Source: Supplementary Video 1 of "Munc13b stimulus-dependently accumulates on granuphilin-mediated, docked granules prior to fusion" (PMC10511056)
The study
The authors ask which Munc13 isoform, a family of proteins thought to prime vesicles for fusion, acts in insulin granule exocytosis. They use a mouse pancreatic beta-cell line, MIN6, and image single granules next to the plasma membrane by TIRF microscopy.

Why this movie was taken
It follows a small area of a living MIN6 cell lacking its own Munc13b (CRISPR knockout) and expressing Insulin-Venus, which marks insulin granules and is sensitive to the pH inside them, and Munc13b-Cherry. Cells in this experiment were depolarized with 60 mM KCl and imaged in two colours. Three panels show the same area: "All" (merge; Insulin-Venus green, Munc13b-Cherry red), "Ins" (Insulin-Venus, grey) and "M13b" (Munc13b-Cherry, grey). TIRF lights only a thin layer beneath the plasma membrane. No clock or scale bar is visible in the supplied frames, and the movie's frame interval is not stated. The video is one of a pair showing individual granules; its own caption gives only the number.

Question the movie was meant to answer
How do the insulin and Munc13b signals at a single granule behave over time, and are they related?

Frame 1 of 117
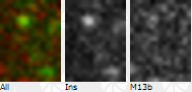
A beta cell stores insulin in acidic dense-core granules, some of which sit docked beneath the plasma membrane. Depolarization opens voltage-gated calcium channels, and the calcium that enters triggers SNARE-driven fusion. In other secretory cells, Munc13 proteins prime vesicles by helping syntaxin open and assemble into SNARE complexes, and lipids and calcium can draw them to the membrane [PMC9581527]. Here Munc13b-Cherry replaces the missing native protein, so the movie can test whether Munc13b is already at a granule, arrives before fusion, or leaves afterward. Venus is partly quenched in the acidic lumen. A fusion pore should therefore make a granule flash as its lumen neutralizes, then fade as insulin escapes, as seen in related beta-cell imaging [PMC4817151].

For now the granules appear intact: one bright Insulin-Venus spot and a dimmer, elongated one that may be two neighbours lie within the TIRF layer, with a fainter signal near the edge, probably a deeper granule. A single frame cannot show whether the brightest is simply closer to the membrane or already neutralizing, nor whether KCl has arrived. Munc13b is spread in weak, grainy patches. One patch overlaps the bright granule and stands above the surrounding grain, so Munc13b may already be present at this docked granule. A similar patch at the area's edge has no matching granule, so one frame cannot establish the association.

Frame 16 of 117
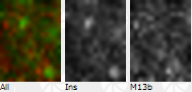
Both granules remain tethered near the plasma membrane, and neither has released its cargo. The upper one holds its place but varies in brightness, ending dimmer than at the start. The lower signal draws into one compact spot, brightens for a frame midway, then settles back. Full fusion should give a flash followed by loss of the spot, and both spots persist. Small movements within the steep TIRF field, where brightness falls off quickly with depth, probably explain much of this, along with noise; a brief pore opening cannot be excluded. The elongated shape seen earlier may have been one granule moving or a neighbour that left.

Munc13b is already weakly enriched at both granules when the interval is taken as a whole, although in single frames it often sinks into the flicker. It is stronger at two other places: a membrane patch below the upper granule, where only a very faint insulin signal lies, and a spot at the far edge with no granule. Munc13b probably occupies docked granules in low amounts and also binds membrane independently of them. The apparent gathering and dispersal from frame to frame is no larger than the noise allows, so it should not be read as arrival and departure.

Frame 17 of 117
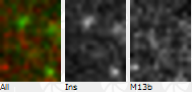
Both granules stay docked and unfused, and Munc13b at the lower one is essentially unchanged from the previous frame. The small spot beside that granule changes shape, but the total Munc13b over the granule stays about the same, so no loss of a priming complex can be inferred. The insulin signal there stays in place, slightly more compact and no dimmer.

The compact Munc13b spot far from the lower granule, at the opposite edge, is not new. It has been present since the opening frames, always without insulin beneath it, so Munc13b can concentrate at membrane that holds no visible granule.

The third insulin signal, near the edge of the area, is a little brighter and displaced toward the upper granule's level. A deeper granule may be edging closer to the membrane, but one frame's change is within the flicker.

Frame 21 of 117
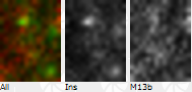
All three insulin granules still hold their cargo, and Munc13b over the upper one rises within this interval. From near background, it climbs over four frames to its highest level so far, while Insulin-Venus dips and then recovers to its usual level. Munc13b was already weakly present at this granule earlier, so this may be a modest gain at an occupied site, a slight approach to the membrane, or chance: the rise is about twice the usual frame-to-frame scatter. The patch in the current frame extends beyond the granule, and Munc13b is brighter still at the area's edge. The insulin recovery has not been followed by loss, so it is not evidence of fusion.

The lower granule alternates between broad and compact and ends dimmer, probably jittering on its tether, with Munc13b low but not absent. The third granule is bright only at the start, then returns to its usual level, so the approach suggested earlier was not sustained. A Munc13b patch is strong near it at the area's edge, but off its centre.

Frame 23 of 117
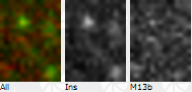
The upper granule remains docked with its cargo, and Munc13b stays with it at a low average level rather than building steadily. Its signal drops in the next frame and then returns as a compact spot almost at the granule's centre, while Insulin-Venus stays steady. Changes of this size also occur at places without a granule, so they cannot be read as binding and release. Munc13b may be held at the docking site by membrane lipids or by the release machinery. An equally bright patch just below has almost no insulin signal, so Munc13b also binds nearby membrane without a docked granule.

The lower granule sharpens, then broadens without losing its cargo, with weak Munc13b over it. The faint insulin signal between the granules marks a dim granule that has been there on average since the start, probably held a little deeper in the TIRF layer. Its changing appearance is mostly flicker around a weak, constant signal, and it shows no flash.

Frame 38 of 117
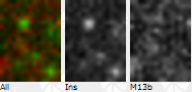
Both docked granules still hold their insulin, and Munc13b remains weakly enriched at each over the interval. The compact spot seen earlier at the upper granule is not visible in every frame, but the average there is the same as before and stays well above that of granule-free membrane. Insulin-Venus at this granule fluctuates around a steady level and ends round. A persistent low amount of Munc13b therefore fits better than brief contact. It is unlikely to be bleed-through, because Munc13b does not brighten when the granule's insulin signal does.

Munc13b is strongest in the membrane region below this granule. The patch changes shape, but its average holds. A very faint insulin signal coincides with it, too weak to be a docked granule like the other two; a deeper or poorly labelled granule is possible. Munc13b may be binding a lipid- or protein-rich membrane patch there.

The lower granule broadens and recovers with no insulin loss, and its Munc13b is slightly higher than before. Between the granules, the dim insulin granule stays put and happens to be compact and brighter in the current frame. Munc13b over this one is near background.

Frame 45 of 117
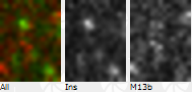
Both docked granules still hold their insulin, and Munc13b stays weakly enriched at both. The upper granule brightens midway, then stretches slightly, and Munc13b over it changes little on average. The lower granule has somewhat more Munc13b, overlapping it in most frames, while its insulin signal dims and recovers. Because the insulin returns, that dimming was probably movement in depth or noise rather than cargo release.

Munc13b remains concentrated in the membrane below the upper granule. It looks fainter in some frames and resolves into two compact spots in the current one, yet its average level there is close to that of earlier frames. A standing patch with rapid noise fits better than repeated loss and return, perhaps because binding lipids or release proteins are enriched there. Munc13b at the area's edge, near the third granule, begins to rise, and the opposite edge keeps its strong spot.

The dim insulin granule between the two docked ones keeps its usual weak signal, so it has neither left nor clearly approached. The third granule brightens for one frame, then fades, without a flash.

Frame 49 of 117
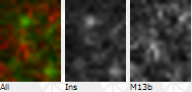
Both docked granules still hold their insulin, and Munc13b is clearer at the lower one than in most earlier frames. A Munc13b patch of similar outline covers that granule as it stretches, and a weakening signal remains over the next three frames. This is a modest gain above a weak enrichment already present. Channel bleed-through is unlikely, because the brighter upper granule produces no such matching patch. Munc13b may be held at this docking site, though one peak of this size can arise by chance. The granule ends slightly dimmer but in place, so no visible release has followed.

The upper granule brightens briefly and then dims, with weak Munc13b over it. Below it, the standing Munc13b patch takes the shape of an arch in the current frame, again with little insulin beneath. The dim granule between the docked ones persists. The third granule's signal spreads into a faint streak without a convincing flash, while Munc13b stays raised at the nearby edge.

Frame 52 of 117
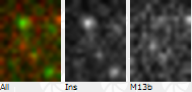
The upper granule brightens over two frames after rounding up from a stretched shape, the clearest change in this interval. It may have moved closer to the membrane, or its lumen may have begun to neutralize; loss of insulin next would support fusion. Munc13b at this granule shows no matching increase.

The dim insulin granule between the docked ones gathers into a small spot, slightly brighter than its average. It has been present since the start, so this is a small fluctuation or slight approach rather than a return to the membrane. Munc13b signal lies mainly to one side of it, and overlaps it in some frames. The lower granule becomes compact and keeps its cargo, with little Munc13b by the current frame.

Munc13b keeps its patch below the upper granule and now concentrates strongly at the area's edge, to more than three times its level before frame 40. This gain is offset from the third granule and has no matching rise in insulin there. Munc13b can therefore accumulate at membrane without a newly visible granule.

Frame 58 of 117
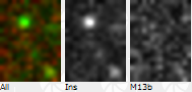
The upper granule brightens sharply in the last two frames and is now the brightest it has been, about three-quarters above its earlier average. It becomes round and intense after having fallen back from its previous rise. This is far beyond its usual fluctuation, so it is a real change: luminal neutralization through a fusion pore would do it, and so would a sudden approach to the membrane. Its cargo has not yet spread or been lost. Munc13b does not build up beforehand; it remains weakly present, as it has been on average since the start.

Munc13b below this granule briefly appears as a broad wedge and then as weak patches, around the same average level. The wedge's edge reaches the dim insulin granule between the docked ones, which stays in place. This fits a standing membrane patch rather than a granule coat. Munc13b also persists at both edges of the area; only the one near the third granule has grown.

The lower granule broadens but keeps its cargo. Munc13b over it is stronger in the current frame, extending beyond its outline, a level it has reached before.

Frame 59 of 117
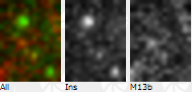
The upper granule stays far brighter than its earlier average for a second frame, despite a slight dip. Its spot remains centred and its insulin stays put. A pore that has opened but not yet let much insulin out could hold this state, as could a granule pressed closer to the membrane. What happens next should separate them.

The dim granule between the docked ones is also near the bright end of its range, with a short Munc13b patch over nearly the same place. On average, Munc13b in this region lies to one side of that granule, so the overlap may come from a neighbouring membrane patch. Both signals are weak and this is a single frame.

Munc13b is strong in its patch below the upper granule, still with very little insulin. Munc13b over the lower granule is low in this frame, as it has been at times before, while the granule becomes compact and keeps its cargo. The third granule's signal fades into a diffuse haze without a flash, probably as it moves deeper.

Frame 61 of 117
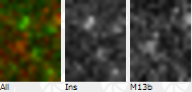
The upper granule is probably fusing. After peaking again at about three-quarters above its earlier average, it loses half of its Insulin-Venus signal in one frame and becomes a dim, stretched patch. At the same moment a faint insulin haze brightens around it, strongest within about two granule widths and weaker farther off. A lumen that neutralizes and then releases insulin sideways along the membrane would do this. Some haze covers the whole area, and a similar rise at frame 16 came without any release here, so a brief change in illumination or a neighbouring event could contribute.

The lower granule dims to a small spot in the same frame, its lowest signal so far, but holds its place; a small shift in depth or the raised background may explain it. The middle and third granules keep their signals, which argues against a general focus change.

Munc13b does not build up at the upper granule beforehand. It is weakly present through the bright phase and drops to near background as the insulin is lost, though a change in one frame is within its scatter. In the patch below, Munc13b persists without matching insulin.

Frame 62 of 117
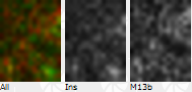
The upper granule has lost all of its insulin signal, completing the sequence expected of full fusion: three bright frames, an abrupt drop with a surrounding haze, then background level. The haze nearest the site has faded too, as released insulin would diffuse away. Undocking cannot be strictly excluded from one colour, but it would not readily explain the flash and the haze together. In related beta-cell imaging, fusion is recognized by just such a flash followed by diffusion [PMC9988257].

The lower granule returns to its ordinary brightness, so its one-frame dimming was not release and it need not be opening a pore. The middle granule dims within its usual range, and the third persists near the edge.

Munc13b is no longer visible at the vacated site. It was weakly enriched there on average while the granule was docked and did not rise before fusion, so its absence now may mean it left with the granule's release; more frames are needed. Elsewhere it forms arcs and patches, strongest toward the third granule, while the patch below the upper site remains.

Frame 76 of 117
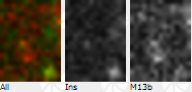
The upper granule's site stays empty of insulin, as expected after full fusion, and the dim granule between the two sites now disappears as well. That middle granule keeps its weak signal until about frame 71, being brightest at 69 and 70, then fades to background over roughly three frames with no flash. It probably moved deeper out of the TIRF layer, although release of a weakly labelled granule cannot be excluded.

The lower granule stays docked and keeps its insulin, slightly brighter than before and brightest at frame 75. Munc13b remains weakly enriched over it on average, with strong fluctuation, and is above that average now. That argues against pore opening and fits movement in depth better.

Munc13b at the vacated upper site is at or below background for the first few frames, then a weak, variable signal returns there without insulin. It may be exchanging with membrane that still holds release proteins, or with nothing granule-related. The patch below persists, with a very faint insulin signal that is clear in one frame only. Munc13b at the edge opposite the third granule falls to well under half its former level. The third granule remains a haze.

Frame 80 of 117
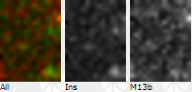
Munc13b stays enriched in its membrane patch below the vacated site, at a somewhat lower level than before the upper granule fused. Its spots scatter and regroup from frame to frame and end as a weak patch, but changes of this size are expected around a steady mean in so weak a signal. A faint insulin signal lies in the same patch and remains, so a deeper or weakly labelled granule may be there. The two signals do not rise and fall together, but both are too near the noise to show whether Munc13b exchanges independently.

The lower granule keeps its cargo: it brightens and tightens, then dims in place, as expected for jitter on its tether. Munc13b overlaps it weakly through the interval, without insulin loss.

The third granule alternates between haze and compact spot, ending compact, probably through movement in depth. Munc13b brightens strongly at the nearby edge in the last frame, but clear of this granule. The middle granule's site stays near background. No fusion-like flash and loss occurs.

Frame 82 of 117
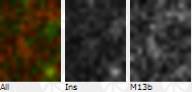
The lower granule keeps Munc13b over it through both frames without releasing its insulin. Its Insulin-Venus signal stretches and then rounds up in place at its usual brightness. Munc13b covers the granule's side as a broad patch, then as a diagonal one, at nearly the same total. Munc13b has been enriched here on average since early in the movie, so a small amount held at the docking site is more plausible than a series of new visits. The shape changes and offset are within what noise produces, so they do not argue against stable binding.

The membrane patch below the vacated site keeps its Munc13b, now as a longer streak, while its faint insulin signal falls below clear detection. Munc13b can therefore be seen there without a visible granule, probably by binding the membrane itself.

The third granule spreads from a compact spot into a dim haze, probably moving in depth. The bright Munc13b at the nearby edge weakens, clear of this granule.

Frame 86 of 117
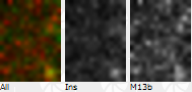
Munc13b now gathers at the lower docked granule in the strongest and most sustained rise so far. It overlaps this granule as a weak patch, becomes a diagonal streak, and over the last two frames reaches nearly three times its usual level, covering almost the whole insulin spot. Insulin-Venus peaks before Munc13b does and then dims slightly, so bleed-through is unlikely. This strengthens the case for recruitment to the docking site, perhaps through membrane lipids or the release machinery, on top of the weak enrichment already there. Priming is possible, but fusion has not followed: the granule's brief sideways insulin extension disappears as the spot becomes compact, fitting movement or a passing neighbour better than cargo release.

The membrane patch below the vacated site keeps a variable Munc13b signal without a clear granule. The third granule brightens once, then becomes haze; a Munc13b spot now touches it, but for only one frame.

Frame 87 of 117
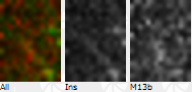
Munc13b at the lower docked granule falls back within one frame from its peak, but stays above its usual level. What remains is a flatter streak that still overlaps the granule, so the peak was brief while some Munc13b stays at the site. Insulin-Venus there dims and stretches diagonally without a flash or loss, more consistent with granule movement than release.

Munc13b is also strong in a long, irregular patch between the membrane patch below the vacated site and the lower granule, a place where it has been weakly enriched all along. A faint diagonal band of insulin signal partly coincides with it. Both proteins could be gathering along a strip of membrane that has moved closer to the glass, or deeper granules may lie there; the match is too weak and brief to show transport or a spreading cargo cloud.

The third granule sharpens from haze while Munc13b over it fades, so that contact did not last. A separate insulin spot brightens at the nearby edge without matching Munc13b.

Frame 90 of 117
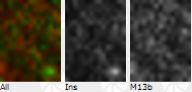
The lower docked granule regains its ordinary insulin brightness as Munc13b falls to a low level. Its Insulin-Venus signal rounds up from the dim, stretched state into a compact spot and then stretches sideways, but it reaches only its usual level, so movement back toward the membrane is enough to explain it and neutralization need not be invoked. Munc13b shrinks from the flat streak and stays below its average here for three frames. The gathering seen a few frames ago was therefore transient and was not followed by visible release.

The long Munc13b patch breaks into weaker spots, though the membrane below the vacated site stays enriched. The insulin band loses its match with Munc13b, then returns only faintly, so the shared strip suggested earlier was not sustained. The third granule spreads and fades without a flash, probably moving deeper; a Munc13b spot then appears beside its dim remnant, with its significance untested.

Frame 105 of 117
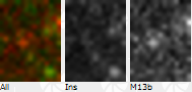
The lower granule remains docked with its insulin, so its earlier recovery in brightness was not fusion. Its Insulin-Venus dims, recovers and settles at nearly its usual level, with no lasting loss. Munc13b over it fluctuates widely around the same weak enrichment as before and does not follow the insulin signal, so the two occupy one site without rising together.

Munc13b is strongest in the membrane patch below the vacated upper site. Its average is as high as at any earlier time, and it is especially bright in two frames, including the current one. Only a very faint insulin signal lies beneath it. Standing local binding, probably to membrane lipids or release proteins, fits better than a granule carrying Munc13b along. At the vacated site itself, Munc13b has fallen to background or below.

The third granule returns from haze as a spot, blurs, then reappears patchily with diffuse Munc13b over it; the strongest Munc13b nearby is at the area's edge, offset from it. A faint insulin signal returns where the middle granule was, at about half its former strength, with weak Munc13b mainly to one side.

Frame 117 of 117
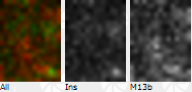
The lower granule reaches the end of the movie still docked and loaded, so none of its brightenings led to full fusion. Its Insulin-Venus fluctuates in place and ends slightly dimmer than its long-term average, probably as it moves on its tether.

Munc13b at this granule rises gradually over the last ten or so frames above its usual weak enrichment, ending as a bright streak along one flank that only touches the insulin spot in the current frame. This suggests a late gain at the docking site or in the membrane beside it, and the movie ends before its outcome can be seen.

Munc13b stays concentrated in the patch below the vacated upper site, with no clear insulin partner, and reaches its highest average at the edge near the third granule. The vacated site itself is now below background. The faint signal where the middle granule was is lost again, and the third granule sharpens and returns to haze.

Overall, Munc13b was weakly but persistently enriched at both main docked granules, without following their frame-to-frame insulin changes. The upper granule released its insulin by probable fusion, without visible Munc13b buildup just beforehand, and later lost its Munc13b enrichment. A priming role is neither shown nor excluded.

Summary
A beta cell holds acidic insulin granules docked beneath its plasma membrane. Depolarization admits calcium, which triggers SNARE-driven fusion; in other secretory cells, Munc13 proteins prime vesicles for this step. A fusion pore should make Insulin-Venus flash as the lumen neutralizes, then fade as cargo leaves. Times are frame numbers because the interval is unknown, and KCl arrival is not marked.

Two granules dominate this small area. The upper one stays docked until frame 57, then is 50 to 75% brighter than its earlier average at frames 58 to 60, halves at 61 while a faint insulin haze spreads around it, and is at background from 62 to the end. This is probably full fusion. The lower granule keeps its insulin throughout. A dim granule between them fades at about frames 71 to 73 without a flash, and a third stays near the edge. Munc13b is noisy in single frames, but averaging shows a stable pattern: weak enrichment at both docked granules, and a stronger patch below the upper one.

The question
The two signals are related in place but not frame by frame. While docked, both main granules carry more Munc13b than any granule-free control position, and Munc13b does not vary with insulin brightness, so bleed-through is unlikely. At the upper granule Munc13b does not build up before the flash. It is at or below background for about five frames after fusion, returns weakly at 67 to 77, then is lost. At the lower granule it persists, peaks at 85 to 86 and rises again at the end without release. Munc13b also concentrates where insulin is barely visible, and the third granule has almost none. One fusion event cannot establish a priming role. A companion clip agrees in one respect: Munc13b at its granule disappears together with the insulin around the fusion-like event.

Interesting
1. Munc13b holds a lasting patch below the upper granule, before and after that granule fuses, with only a very faint insulin signal. It may mark a lipid- or protein-rich release site, or a deep granule. The patch is well supported, its cause uncertain. Test it with syntaxin or lipid co-imaging and lipid-binding mutants.

2. The upper granule's bright phase lasts three frames before the abrupt loss. If the interval were the 103 ms used in related beta-cell imaging [PMC4817151, PMC9988257], the pore might stay narrow for about 0.3 s before insulin escapes. The flash and loss are clear. The haze is less certain, because a weaker one at frame 16 came without release here. Faster imaging with a pH-insensitive granule-membrane marker would separate pore opening from cargo release.

3. The lower granule stays loaded despite persistent Munc13b, including its strongest gathering at 85 to 86. Munc13b may be insufficient for fusion, or the granule may lack calcium or other machinery. Retention is clear, the interpretation tentative. Test it with local calcium imaging, a second stimulus and priming-deficient Munc13b.

